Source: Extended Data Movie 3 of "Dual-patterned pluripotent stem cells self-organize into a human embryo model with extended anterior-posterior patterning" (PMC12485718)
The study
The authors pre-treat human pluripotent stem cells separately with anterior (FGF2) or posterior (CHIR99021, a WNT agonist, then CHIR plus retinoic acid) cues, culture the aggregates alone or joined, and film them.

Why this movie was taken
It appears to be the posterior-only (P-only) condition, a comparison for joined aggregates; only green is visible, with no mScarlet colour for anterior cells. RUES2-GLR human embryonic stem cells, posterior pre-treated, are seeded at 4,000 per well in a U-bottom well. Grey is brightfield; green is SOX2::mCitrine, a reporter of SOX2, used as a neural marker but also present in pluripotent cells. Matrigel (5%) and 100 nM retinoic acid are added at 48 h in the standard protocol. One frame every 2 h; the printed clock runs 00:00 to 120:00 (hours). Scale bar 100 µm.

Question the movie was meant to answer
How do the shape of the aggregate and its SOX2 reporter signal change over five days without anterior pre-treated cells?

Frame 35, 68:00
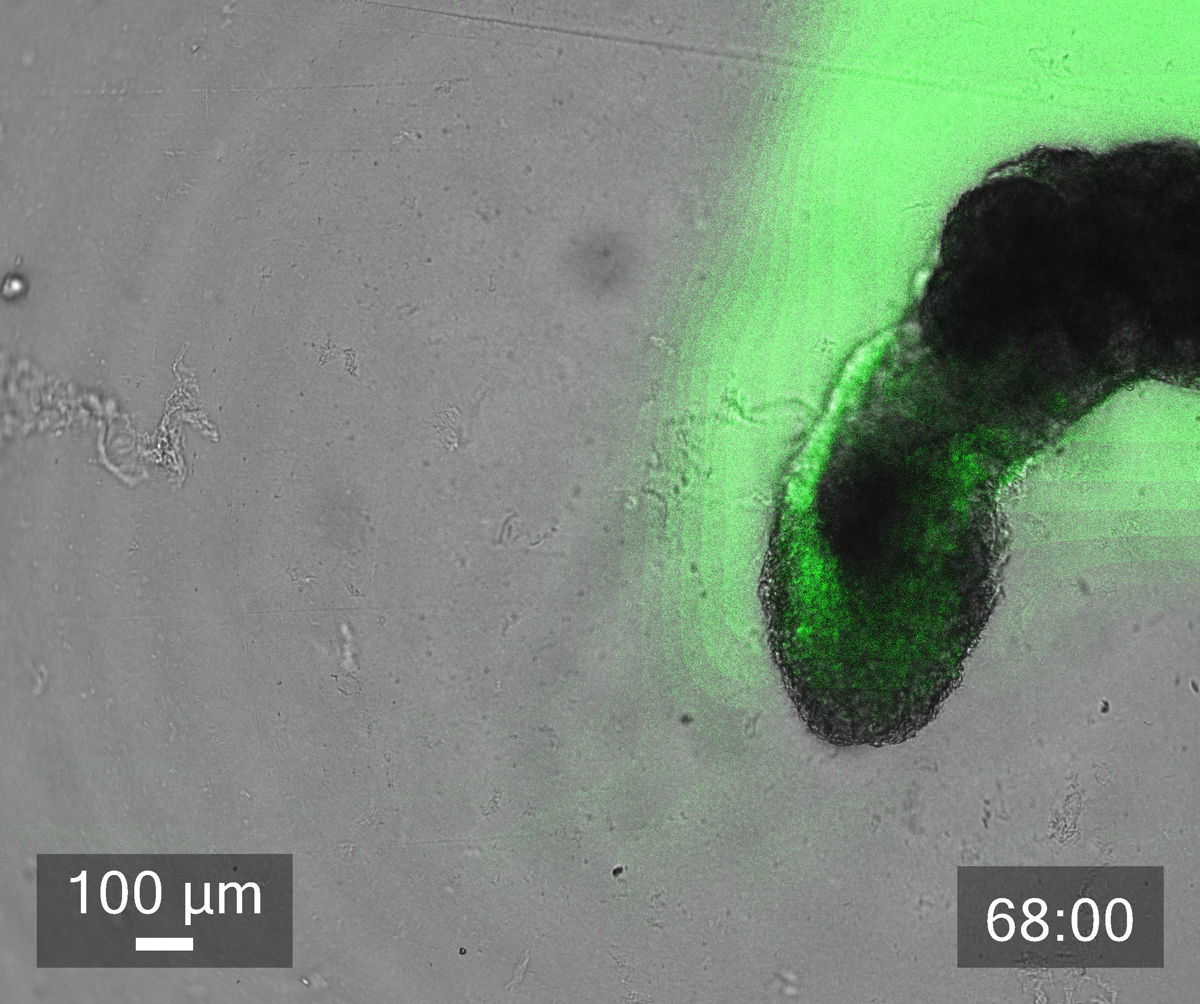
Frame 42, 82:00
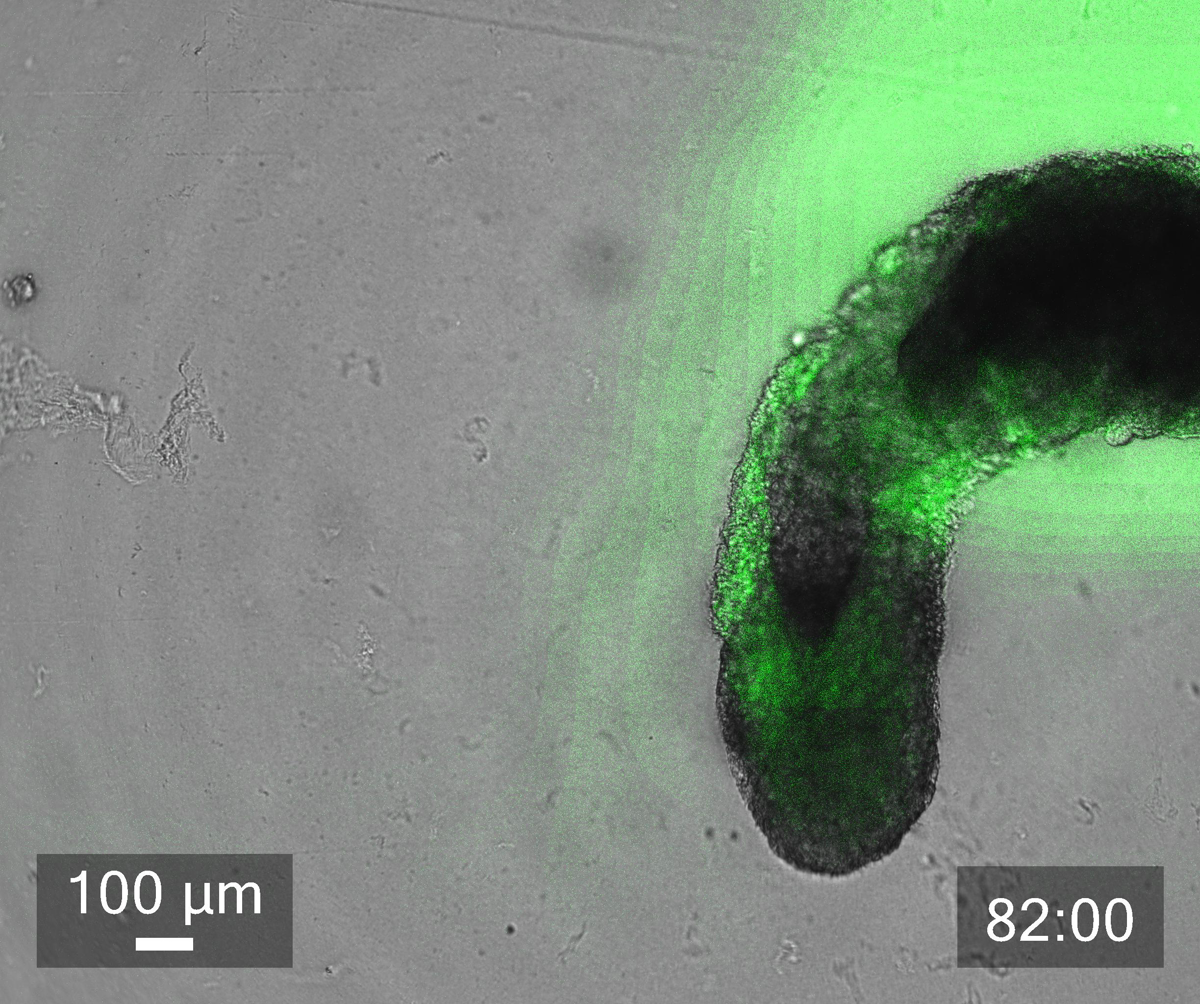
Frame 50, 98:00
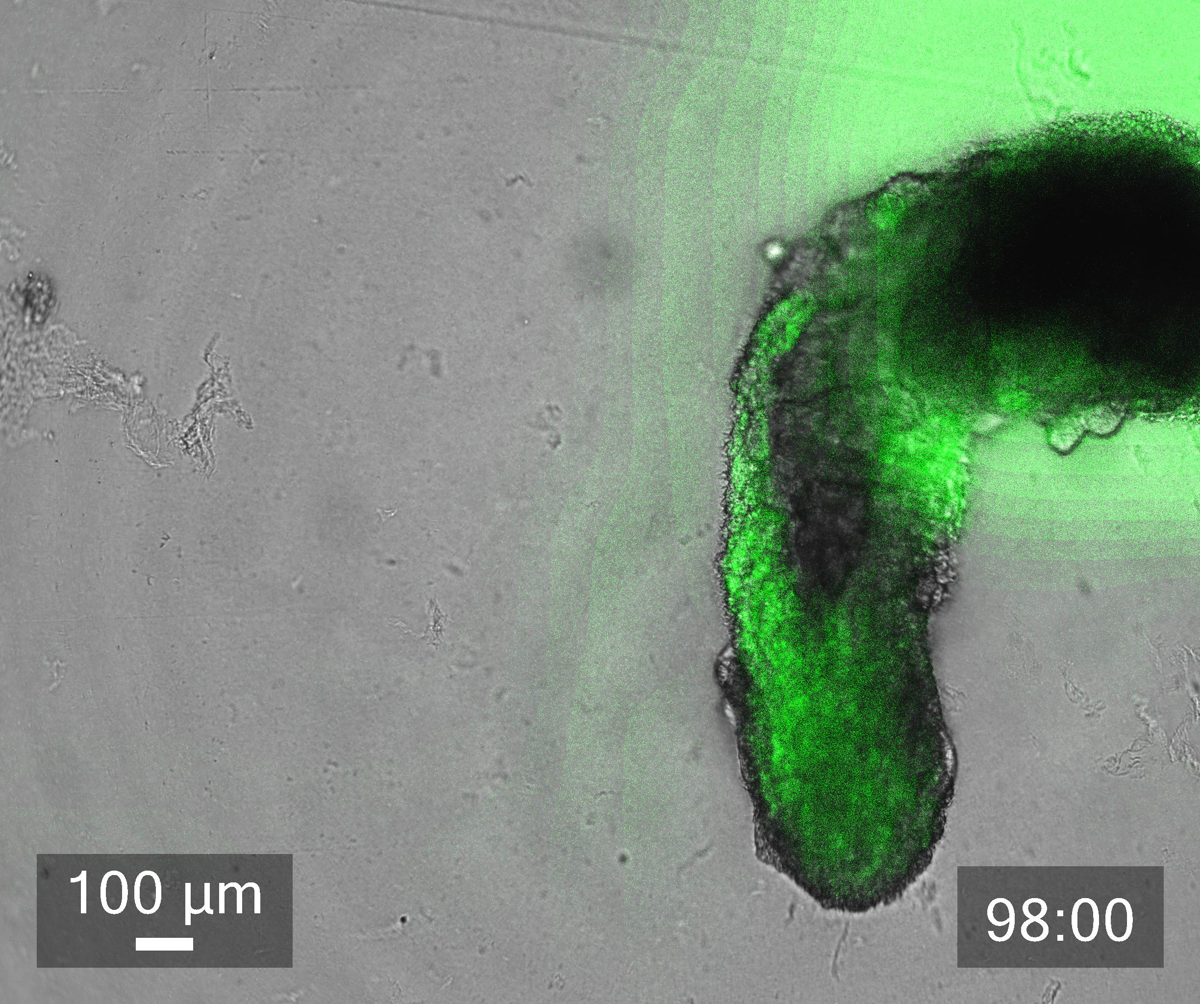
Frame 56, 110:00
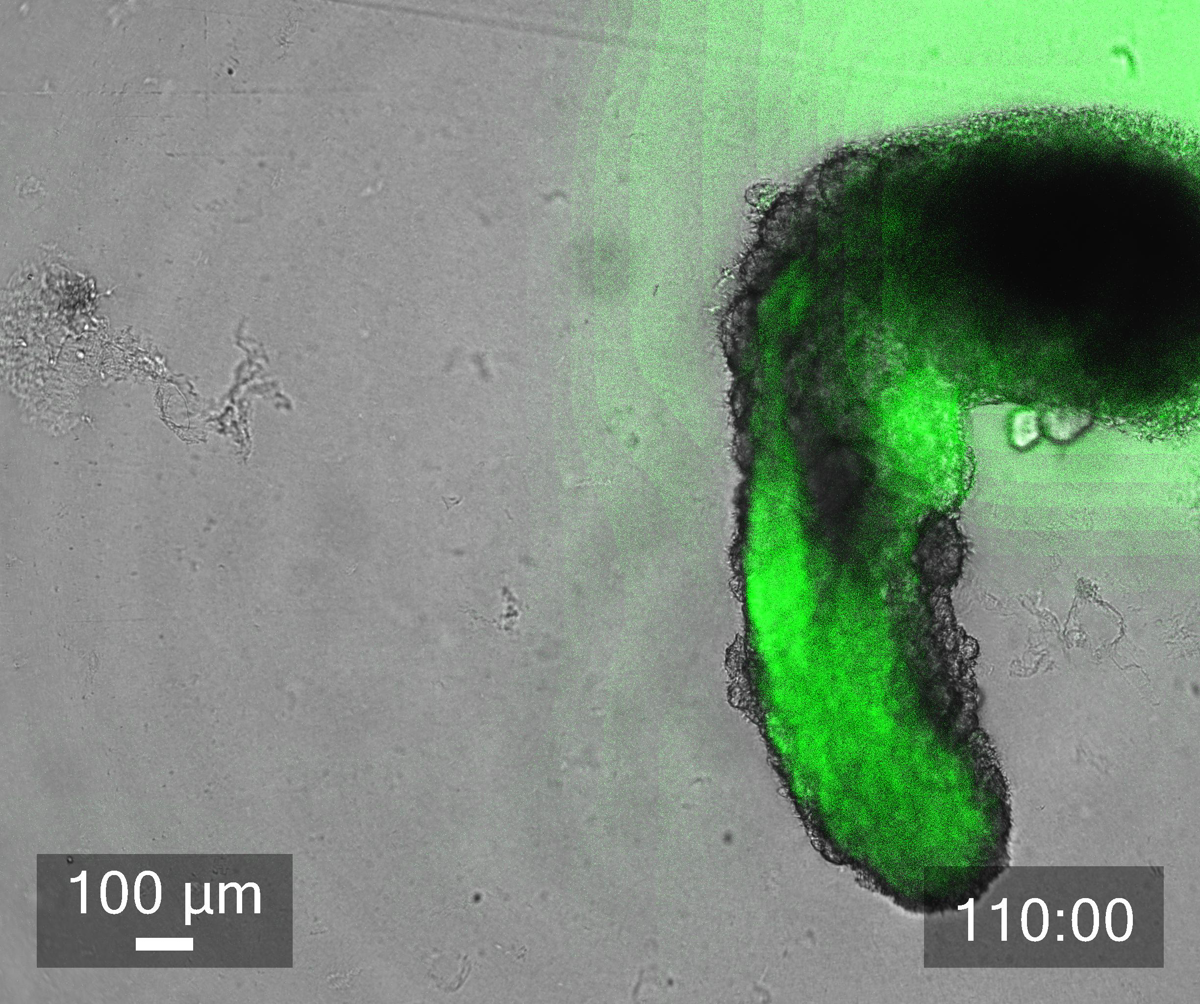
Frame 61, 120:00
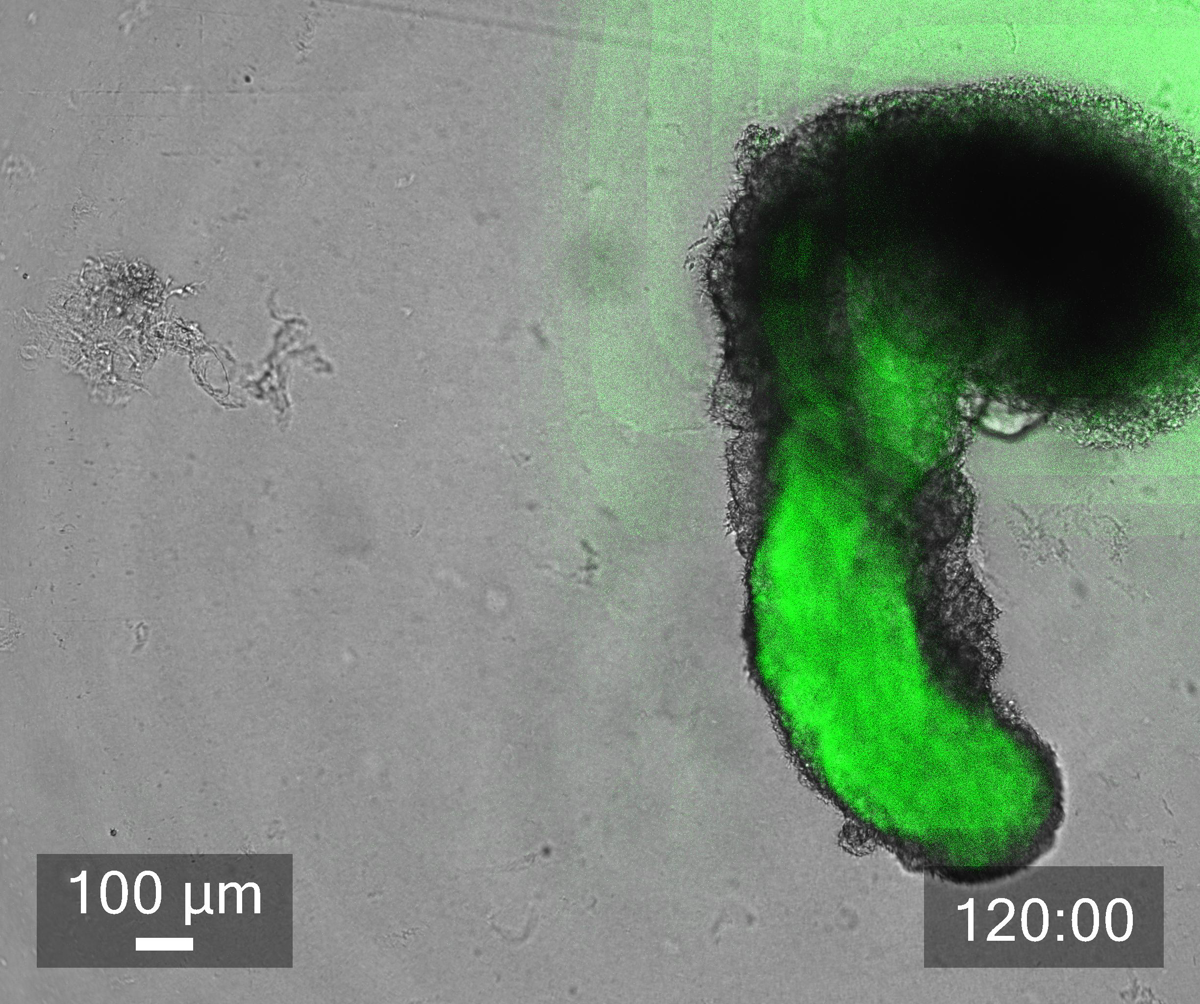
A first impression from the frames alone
SOX2 signal advances from base to tip, and extension stalls as the tip turns positive. Frames: while the limb extends (56:00-82:00), grainy SOX2::mCitrine sits at its base, the outer strip and the inner bend, and the free tip is weak. From about 88:00 the distal half brightens, and by 110:00 signal is continuous nearly to the tip. Tip advance falls over 82:00-98:00, and little net lengthening is clear after 98:00, when bending takes over. Established: in embryos, posterior growth depends on a progenitor zone whose loss accompanies the end of axis extension, with high SOX2 and falling TBXT marking neural commitment. Inference: the weak tip may be a SOX2-low growth zone that becomes neural and is exhausted, so that posterior-only tissue ends its own elongation. Thinning, focus and falling background could exaggerate the late rise.

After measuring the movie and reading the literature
Late SOX2 rise without proof of growth arrest
In one posterior-only human gastruloid the tail brightens for a SOX2 reporter after about 86 h, starting in the middle of the limb rather than at its base, while the limb keeps lengthening at a slowly falling rate, so this movie does not show that SOX2-positive conversion of the tip ends growth.

What cannot be tested comes first. This is one gastruloid, with no TBXT signal, no raw images and no perturbation, so exhaustion of a progenitor zone can be neither shown nor fully excluded.

The late brightening is real. Mean signal 106-318 um from the tip goes from 21 at 86 h to 57 at 94 h and 88 at 120 h, where surroundings read near zero. Falling medium fluorescence may contribute: a halo round fixed dirt in the joined movie falls by roughly a third.

The direction is only partly as described. After halo correction, mid-limb passes a level of 60 first, at 100 h; the signal reaches 106-159 um from the tip at 106 h, and 583 um, toward the base, also at 106 h. Within the distal 370 um it does move toward the tip, but it does not start at the base. A standing gradient could give the same order, and the relative rise at 86-94 h was largest near the tip. Before about 78 h the picture is unsafe: a square halo lies 124-158 px from dark tissue, and near the base the tissue reads below the medium beside it. At 82 h, free of that halo, the tip is truly weaker than mid-limb.

The stall is largely a matter of reference frame. The tip stops advancing in the image after 90 h, while the base recedes and the limb bends. Between tissue points, flow gives 11.0, 8.4, 7.6, 7.2 and 6.6 um/h over 70-120 h. The method recovered a known 6% stretch, and the distal half grew from 295 um at 98 h to 370 at 118 h. A green-channel tracker agrees. Against this, area is flat from 114 h and the outermost segment is flat from about 84 h, though its seed slides. Lengthening slows; it may end near 114 h; it does not stop when the tip brightens.

In the 1 other movie with posterior reporter cells, the cap brightens from about 64 h and flow length rises until 108 h, though a cruder mask length plateaus at 68 h. Fig. 1b shows a P-only tip that is green at 48 and 72 h, and stained joined gastruloids have posterior SOX2 at 48-96 h. SOX2 is also an NMP marker here, so a positive tip is not evidence of lost progenitors.

The nearest opened paper, PMC11469962, already shows elongating SOX2-positive tails. What is left is timing, in one gastruloid. TBXT imaging of several P-only wells with uncorrected data would decide.

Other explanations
1. A SOX2-low growth zone turns neural, is exhausted, and ends elongation: about 0.12. The deciding tests (TBXT imaging, perturbation, many aggregates) cannot be run here. For: weak tip at 82 h, mid-limb to tip spread, outermost segment flat from about 84 h. Against: the distal half keeps growing, 295 um at 98 h to 370 at 118 h; the largest loss of rate (11.0 to 8.4 um/h) comes before most of the rise; the joined movie lengthens during its rise; the Fig. 1b P-only tip is green at 48 and 72 h.
2. The late brightening is mainly optical or display effect: about 0.1. For: the halo at a fixed dirt spot in the joined movie falls from about 100 at 70-80 h to 62-80 at 90-120 h, which might add 20-40 units. Against: the tip gains about 67 units over 86-120 h; brightfield transmission in the distal bins barely changes from 66 to 110 h, though it rises at the tip by 120 h (0.29 to 0.42). Focus was not measured separately.
3. Slowing set by size, mechanics or Matrigel: compatible with the best explanation and not testable here. Withheld Matrigel shortens joined gastruloids (Extended Data Fig. 3d).

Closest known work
Nearest opened: PMC11469962, RA-gastruloids from the same reporter line and a near-identical posterior protocol. Same: elongated SOX2-mCit neural tube, length growing with time to 1.5-2.0 mm, SOX2-mCit rising with RA dose. Left as new: the mid-limb-first timing and its relation to speed, in one gastruloid; not found in the passages read, figures of that paper not opened.
PMC4384752 (opened): chick axis slowing linked to posterior Hox genes and falling Brachyury; its introduction cites raised tail-bud RA signalling and Sox2 with truncation in Cyp26A1 mutants; no Sox2 up-regulation was seen in Hoxa13-electroporated tail buds. Same: gradual slowing and progenitor state. Differs: embryo, with perturbation.
PMC13533433 (opening of abstract only): Sox2/Tbxt dual reporter in mouse cells. Not opened.
PMC13535096 (opening of abstract only): retinoic acid and FGF control mouse gastruloid elongation. Not opened.

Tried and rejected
Length to the frame edge stops after 104 h, but the base leaves the field and the late tip meets the time stamp; the tip chosen at 110-120 h sits at the stamp, so late bins nearest the tip are unreliable. Lab-frame tip position was rejected for the same reason as a measure of length. Raw profiles before about 78 h were rejected for the halo. Inside-minus-outside correction is approximate, since the halo partly saturates near the base. My first claim that the distal limb brightens with no order was withdrawn: the threshold test shows order within the distal 370 um. The flow seed nearest the tip slides away from the true tip late, so tip-local growth is poorly measured. In the joined movie the shortest-path length cuts inside the curve and its mask is clipped late; it plateaus, unlike the flow. Fig. 1b was judged by eye with unknown contrast settings.

